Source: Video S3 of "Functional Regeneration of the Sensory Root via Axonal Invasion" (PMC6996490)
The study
The authors use a focused laser to cut single dorsal root ganglion (DRG) sensory axons outside the spinal cord in living, anaesthetised zebrafish larvae at 3 days post-fertilization, modelling root avulsion. They film the neurons afterwards and test how drugs and Src expression affect actin and axon behaviour at the dorsal root entry zone.

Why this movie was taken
If it is Video S3, it belongs to the cotreatment tests, in which larvae received the microtubule stabiliser Taxol plus either GM6001 (a pan-inhibitor of matrix metalloproteinases) or SU6656 (a Src family kinase inhibitor) directly after injury; which one is not labelled. Larvae are Tg(sox10:gal4); Tg(uas:lifeact-gfp), so the greyscale signal is Lifeact-GFP, reporting filamentous actin in sox10-expressing cells including DRG neurons. Single panel, presumably a confocal z-projection, one image every 5 min; printed clock 5 to 595 min. A red circle is drawn on the frames without explanation. No scale bar is printed.

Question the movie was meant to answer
How do the lesioned axon and the actin in its growth cone behave over time under this treatment?

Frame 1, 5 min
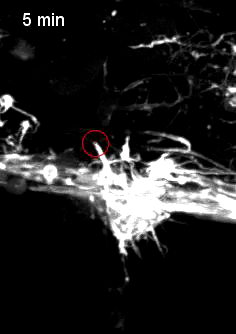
The dorsal root ganglion holds sensory neurons, each with a peripheral axon toward the skin and a central axon that climbs to the dorsal root entry zone (DREZ) and joins the spinal cord. In other zebrafish work, pioneer axons cross the DREZ using invadopodia, actin-rich protrusions that depend on Src and work with matrix metalloproteinases to breach the cord's boundary. Regrowing axons often fail there. Taxol stabilises microtubules and may promote this invasive actin; blocking metalloproteinases or Src would test whether Taxol's effect needs that machinery.

At 5 min on the clock, the bright central mass is probably the ganglion with its sox10-expressing neurons and glia, so packed with Lifeact-GFP that saturation hides individual cells. Thin filopodia-like processes extend from its lower edge, showing that its cells are still making protrusions. From the opposite side, a stout, actin-rich process ends within the circle, probably the stump of the cut central axon. Its tip is blunt and narrow, without a spread growth cone or a distinct actin focus. A second tapered process stands beside it. The longitudinal band is probably nerve or glial bundles, and the branched cells beyond may be oligodendrocyte-lineage cells. A single frame cannot show whether the stump is growing or retracting.

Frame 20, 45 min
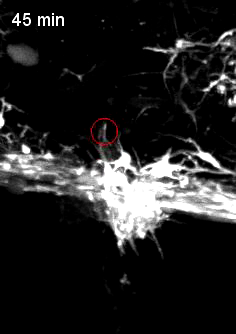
The cut axon's tip appears to be rebuilding a motile growth cone, which probes toward the cord without holding its ground. The stump first shortens slightly. By 15 min a dimmer veil has spread beside its dense actin core, and by 20 min a tapering, actin-rich projection reaches further dorsally. It thins and dims by 30 min, collapses to a short fan at 35 min, and at 45 min is again a slender spike above a faint veil, while the densest actin has receded toward the ganglion. Cycles of actin assembly and disassembly probably drive this probing; no focus persists at the tip, as a stable invadopodium would require. The veil could belong to a glial cell.

The axon is not probing alone. A dim, branched structure just dorsal to the stump rounds up by 10 min and sends a fine process down by 15 min, which lines up with the axon's tip at 20 min. It then draws away along the cord and fades by 45 min. It is probably an oligodendrocyte-lineage cell, since in uninjured larvae such cells extend processes to the DREZ [PMC9207214], though the severed distal axon is possible, and overlap in projection does not prove contact. The circle moves with the tip, so it probably marks the growth cone. The neighbouring process has shortened into a knob bearing short spikes.

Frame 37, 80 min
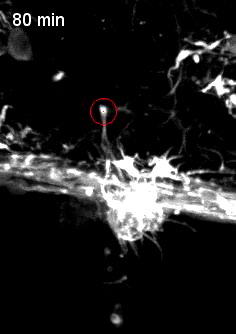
The cut axon has switched from probing in place to net growth toward the cord, and its tip has then stalled and gathered actin. From about 55 to 70 min the growth cone steps dorsally and leaves a thin shaft behind it, so it now holds the ground it gains. By 70 min it broadens into a dimmer cone, actin fills it at 75 min, and by 80 min this has condensed into a compact, bright Lifeact focus with no further advance. The veil narrows into the shaft's splayed base, which fits axonal membrane being drawn into the shaft, though a glial sheath remains possible.

In uninjured larvae, pioneer axons stall at the DREZ and concentrate Lifeact in the growth cone's centre before entering [PMC6362287], so this may be an invasive structure. A collapsing growth cone could look similar; whether the focus lasts and the axon then crosses should help separate them.

A branched cell in the cord, probably of the oligodendrocyte lineage, spreads a broad arm until about 65 min and withdraws it. At 75 min a dim fan abuts the growth cone from the side, shrinking to a small star by 80 min, just as the focus condenses. It may be a cord cell's process or a lateral extension of the growth cone; the coincidence does not show that either caused the other.

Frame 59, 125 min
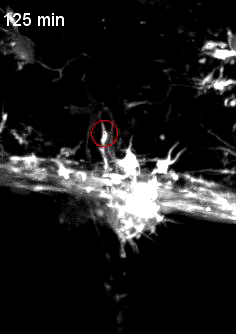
The cut axon has lost its foothold and is retreating, so the advance did not become entry into the cord. The compact Lifeact focus seen at 80 min is largely gone by 85 min, too brief to support a stable invasive structure. The tip stays near its furthest point, dim and on a thin shaft, until about 100 to 105 min. By 110 min it has pulled back toward the ganglion as the shaft becomes shorter, thicker and richer in actin, consistent with actomyosin contraction or actin redistribution. A new focus forms at the shortened tip by 115 min and lies still closer to the ganglion at 125 min, so it accompanies retreat rather than a held position. This could reflect impaired adhesion or invasion under the inhibitor, but the movie has no control.

Before the retreat, other processes gather around the dim tip. A cord cell, probably of the oligodendrocyte lineage, sends an arm up to it around 95 to 100 min, while a faint star-shaped body appears on its opposite side. That body stays at the old level after the axon drops, and by 120 to 125 min its fine arms run down on both sides of the shortened tip. It is therefore probably another cell, or membrane left by the axon. Contact could trigger retraction, but overlap in projection cannot prove they touched.

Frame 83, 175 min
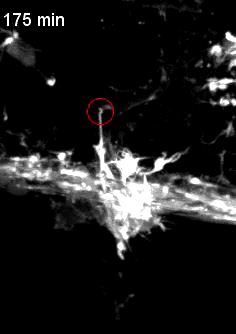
The cut axon recovers from its retreat and regrows toward the cord, but nothing yet suggests entry. The Lifeact focus of 125 min disperses as the tip advances by 130 min; the axon then pauses until about 155 min, and a second advance carries it by 170 min back to about the level it had reached at 70 to 80 min. The focus thus accompanied a brief reversal, not invasion. At 170 min the growth cone curls sideways into a small hook, and at 175 min it is dim and bends sharply, as a growth cone deflected by a barrier might, with no actin focus building there. Actin instead fills the shaft and its splayed base; a side branch at 135 to 140 min shortens to a stub, leaving an actin-rich node. Stabilised microtubules may support the shaft while invasion stays weak, though this remains a guess.

The faint cell beside the tip breaks into bright beads at 130 min and is hardly visible by 145 min. The neighbouring "knob" now looks more like a separate cell, extending protrusions toward the shaft and transiently linking with another cell. In the cord, one branched arm condenses into an actin-rich bulb by 160 min, while another cell extends a process toward the bent tip; contact is unproven.

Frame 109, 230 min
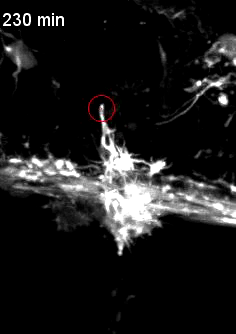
The cut axon has stalled short of any visible entry into the cord, and its tip keeps reorganising actin while gaining little ground. After the bent tip withdraws, Lifeact builds up in the distal shaft and tip from 185 to 205 min. It thins at 210 min as the growth cone edges dorsally by about the distance it had lost and probes to the side opposite its 175 min bend, again most clearly at 220 min. That small step suggests the stored actin fed extension rather than a breach. By 230 min the tip is straight and blunt, still at about its 170 min level. Bending both ways at about the same level fits a growth cone testing a barrier, though poor adhesion could look similar.

A second actin-rich process rises beside the shaft from about 190 min, bridges to it at 220 to 225 min, and by 230 min forms a looped meshwork with it. It may come from the neighbouring filopodia-bearing cell, perhaps glia tracking the axon, but its root lies close to the shaft's own base, so an axon branch or second axon is also possible. A cord cell's long process extends toward the root until 220 min, then partly withdraws without clear contact.

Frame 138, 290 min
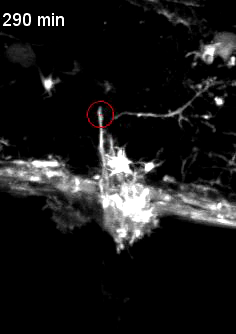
The cut axon still fails to gain ground: it bends, retracts and recovers only about the level it held at 230 min. The growth cone curls into a hooked, actin-rich tip at 240 min, straightens by 250 min, then drops back to a low point near the ganglion at 265 min before climbing again. Dense actin stays at the tip from about 240 to 280 min, first as a bulb and then as a pointed swelling. It outlasts the earlier foci but travels down and up with the tip, so it does not mark a held position and produces no visible breach. By 290 min the swelling thins as the tip edges dorsally, suggesting that actin fed slow extension or simply dispersed, rather than forming an invadopodium.

Behind it, swellings along the shaft smooth out into a thin, straight axon, perhaps under tension or microtubule-supported. The neighbouring process arches to the shaft from about 250 to 285 min, then shrinks to a dim stub, so that link was temporary.

The cord cell's process extends by 255 min, withdraws by 270 min as the axon also drops, then nearly reaches the growth cone at 285 to 290 min. It may be sampling the axon, but contact remains unproven.

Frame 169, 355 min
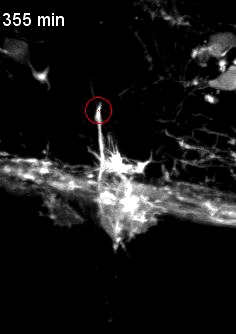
The cut axon falls back, recruits actin along its shaft and regrows, ending only marginally beyond its 290 min level, still without visible entry into the cord. The tip shortens and dims by 300 min, recovers by 325 min, slips back by 335 min, then steps dorsally to a crooked, furthest point at 350 min. Lifeact thickens the distal shaft before that last step, so new actin may have powered the extension. By 355 min the tip has already given up part of the gain and is a pointed, bright wedge. This could be an early invasive focus, but similar ones have dispersed. A hair-thin process beyond the tip is faintly present by 335 min, before the tip advances, so it may belong to another cell.

The neighbouring cell again bridges to the shaft from 315 to 325 min, then lets go, leaving short filopodia. The cord cell's long process withdraws from about 295 min as the axon also retreats. Mutual repulsion is possible, but both were already cycling. Other cord cells extend more longitudinal branches, so protrusion is not generally blocked.

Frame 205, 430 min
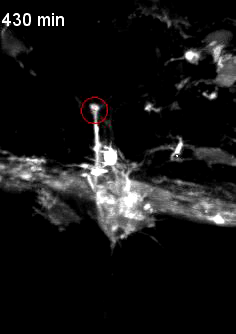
The cut axon holds its ground but does not enter the cord, and its growth cone changes from a pointed, probing tip into a rounded, actin-rich bulb. The tip slips back by 365 min, is pointed and densely filled at 370 to 375 min, and recovers as a blunt end by 380 min. Dense actin stays at the tip throughout, for more than an hour, despite another small dip at 405 min. This focus outlasts the earlier ones. Uninjured pioneer axons stall at the DREZ for up to 100 min while actin fills the growth cone [PMC6362287], so its duration fits an attempt at invasion. With no net advance, a stalled growth cone or retraction bulb seems at least as likely.

The neighbouring cell sends a broad process along the shaft at 365 min, draws it back, and by 425 to 430 min is a compact, smooth-edged ball. It may be contracting, preparing to divide or dying.

A cell probably of the oligodendrocyte lineage extends branches that overlap the neighbouring cell beside the ganglion by about 380 to 385 min. Its cell body comes into view by 400 min, suggesting migration toward the root. Most branches have thinned by 430 min, and contact remains unproven.

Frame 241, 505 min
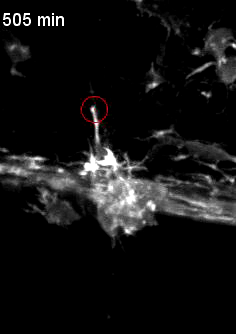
The cut axon makes one more brief advance and loses it, so after more than eight hours it still shows no visible entry into the cord. The actin-rich bulb of 430 min slips back to a low point at 445 min, where it sends a spike sideways, and recovers by 455 min. It shrinks to a small, dim spot by 465 to 470 min. At 475 to 480 min the growth cone reaches further dorsally, leans to one side and carries a new rounded bulb. By 490 min it has shortened into a straight, swollen end, and by 505 min into a narrow tip slightly below its 430 min level. Actin therefore left the tip and refilled it without a breach, which weakens the invasive-focus reading; weak adhesion or a barrier remains plausible.

The neighbouring cell regains horn-like protrusions and filopodia from 440 min, making death or division unlikely explanations for its rounding. It and the actin-rich node now flank the shaft's base, perhaps as glia gripping it.

A probable oligodendrocyte-lineage cell spreads into a star by 475 to 480 min. Its branches overlap the neighbouring cell's horn, and one thin process reaches the dim veil beside the shaft; it then withdraws by 490 min. The axon shortens at the same time; contact-induced retraction is possible but unproven.

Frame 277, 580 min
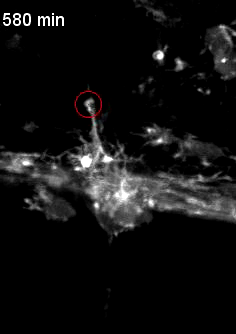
The cut axon again drains and refills its tip with actin, ending at 580 min with a rounded bulb only slightly dorsal to its 505 min level and no visible entry into the cord. By 515 min the dense Lifeact has dropped back into a short, stout shaft, about as close to the ganglion as at 125 min, while a dim, tapered process reaches well beyond it. This could be the axon's own actin-poor leading end or another cell's process. The bright shaft lengthens again by 525 to 530 min, then dims at 540 min. A small bulb flickers at the tip at 545 min and fades at 550 min. From 555 min the tip swells into a lasting bulb with a paler centre, still present at 580 min. That shape fits a stalled growth cone or retraction bulb better than a compact invasive focus, though a slow attempt at invasion is not excluded.

At the shaft's base, one node sends up a stout process from 535 to 545 min and withdraws it by 555 min, then rounds up; the horned neighbour shrinks. The axon's base now splays into fine branches. In the cord, a compact, bright sphere appears at 580 min, perhaps a cell rounding for division or dying.

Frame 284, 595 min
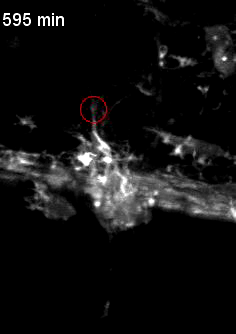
The cut axon loses its last actin bulb without breaching the cord, so nearly ten hours of probing end with no visible entry. The bulb shrinks by 585 min, is a small spot by 590 min, and by 595 min leaves only a dim tip slightly closer to the ganglion. A focus lasting about half an hour with no advance fits a stalled growth cone better than a stable invadopodium. Meanwhile Lifeact thickens the proximal shaft into a dense, bent segment, so actin is probably disassembling distally and assembling or contracting nearer the base, although a neighbouring glial process could contribute. This would fit an axon that still remodels actin but lacks adhesion or invasive machinery; without a control, the inhibitor cannot be held responsible.

In the cord, the bright sphere opens into a small ring with a spot below, favouring a transient actin-coated swelling or vacuole over a dividing cell. A probable oligodendrocyte-lineage cell again extends a tapered arm toward the root.

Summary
A DRG neuron regrows its cut central axon by assembling actin in a growth cone, which must grip its surroundings and, at the DREZ, breach the cord's boundary. Known work links that breach to Src-dependent, actin-rich growth-cone foci resembling invadopodia [PMC6362287]. Here the cut stump probed in place until about 50 min, advanced until 70 min, gathered an actin focus at 80 min and retreated by 110 to 125 min. It regrew by 170 min and bent sideways. Thereafter it repeatedly fell back (265, 365, 445 and 515 min) and returned to about the same level. Measured against the ganglion and nerve band, which drift slightly, the tip was no further dorsal at 580 min than at 70 min; its furthest reaches, near 235, 350 and 480 min, exceeded that level only briefly, by about a tenth of the shaft's length. Lifeact repeatedly filled and left the tip. The longest-lasting accumulation, about 355 to 450 min, and the last bulb, 555 to 585 min, brought no visible entry. By 595 min the tip was dim. Neighbouring cells, probably glia, repeatedly bridged to the shaft, while probable oligodendrocyte-lineage cells extended and withdrew processes around it. Protrusion therefore continued, but invasion was not seen.

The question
The movie answers partly. The lesioned axon regrows from a short stump within about 70 min, then makes no lasting gain for almost nine hours. Returning to one level and bending there in both directions suggests a ceiling, such as a barrier or the limit of its adhesion. Growth-cone actin forms foci that disperse or move with the tip (80, 125, 240 to 280, 355 to 450 and 555 to 585 min) without a visible breach. A companion movie from the same study, treatment unlabelled, shows what success looks like: a tip holds a bright focus at one level for about two and a half hours, then travels along the cord. No such turn into longitudinal growth occurs here. This fits failed invasion despite Taxol, if the treatment is as presumed. The cord boundary is unlabelled, however, so the axon may have stalled at the DREZ or never reached it, and a dim process could have escaped detection. Without a Taxol-only control or a known inhibitor, the failure cannot be attributed to blocked metalloproteinases or Src.

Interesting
1. Processes that probably belong to oligodendrocyte-lineage cells came up to the axon repeatedly (about 20, 75 to 80, 95 to 125, 285 to 290 and 475 to 480 min); after several of these the axon shortened. They may survey or repel regrowing axons; in uninjured larvae such cells do contact the DREZ [PMC9207214]. I am fairly sure of the approaches but unsure of identity, contact or effect, since the axon also shortened without them. Two-colour volumetric imaging and ablation of those cells could test this.

2. A filopodia-bearing cell beside the shaft repeatedly overlapped or bridged to it (220 to 230, 250 to 285, 315 to 325 min), rounded by 430 min and protruded again. It may be glia guiding, bracing or restraining the axon. Bridging in projection is clear; cell identity and function are guesses. Glial markers, sparse labelling and ablation would help.

3. The ganglion's ventral protrusions, prominent at 5 min, were largely gone by 595 min while its Lifeact signal dimmed by more than half, against about a third in the nerve band. Bleaching alone would not easily explain that difference, so its cells may have quietened after injury, although cell types may bleach or lose label at different rates. Confidence is low; uninjured ganglia and a stable membrane marker would test it.

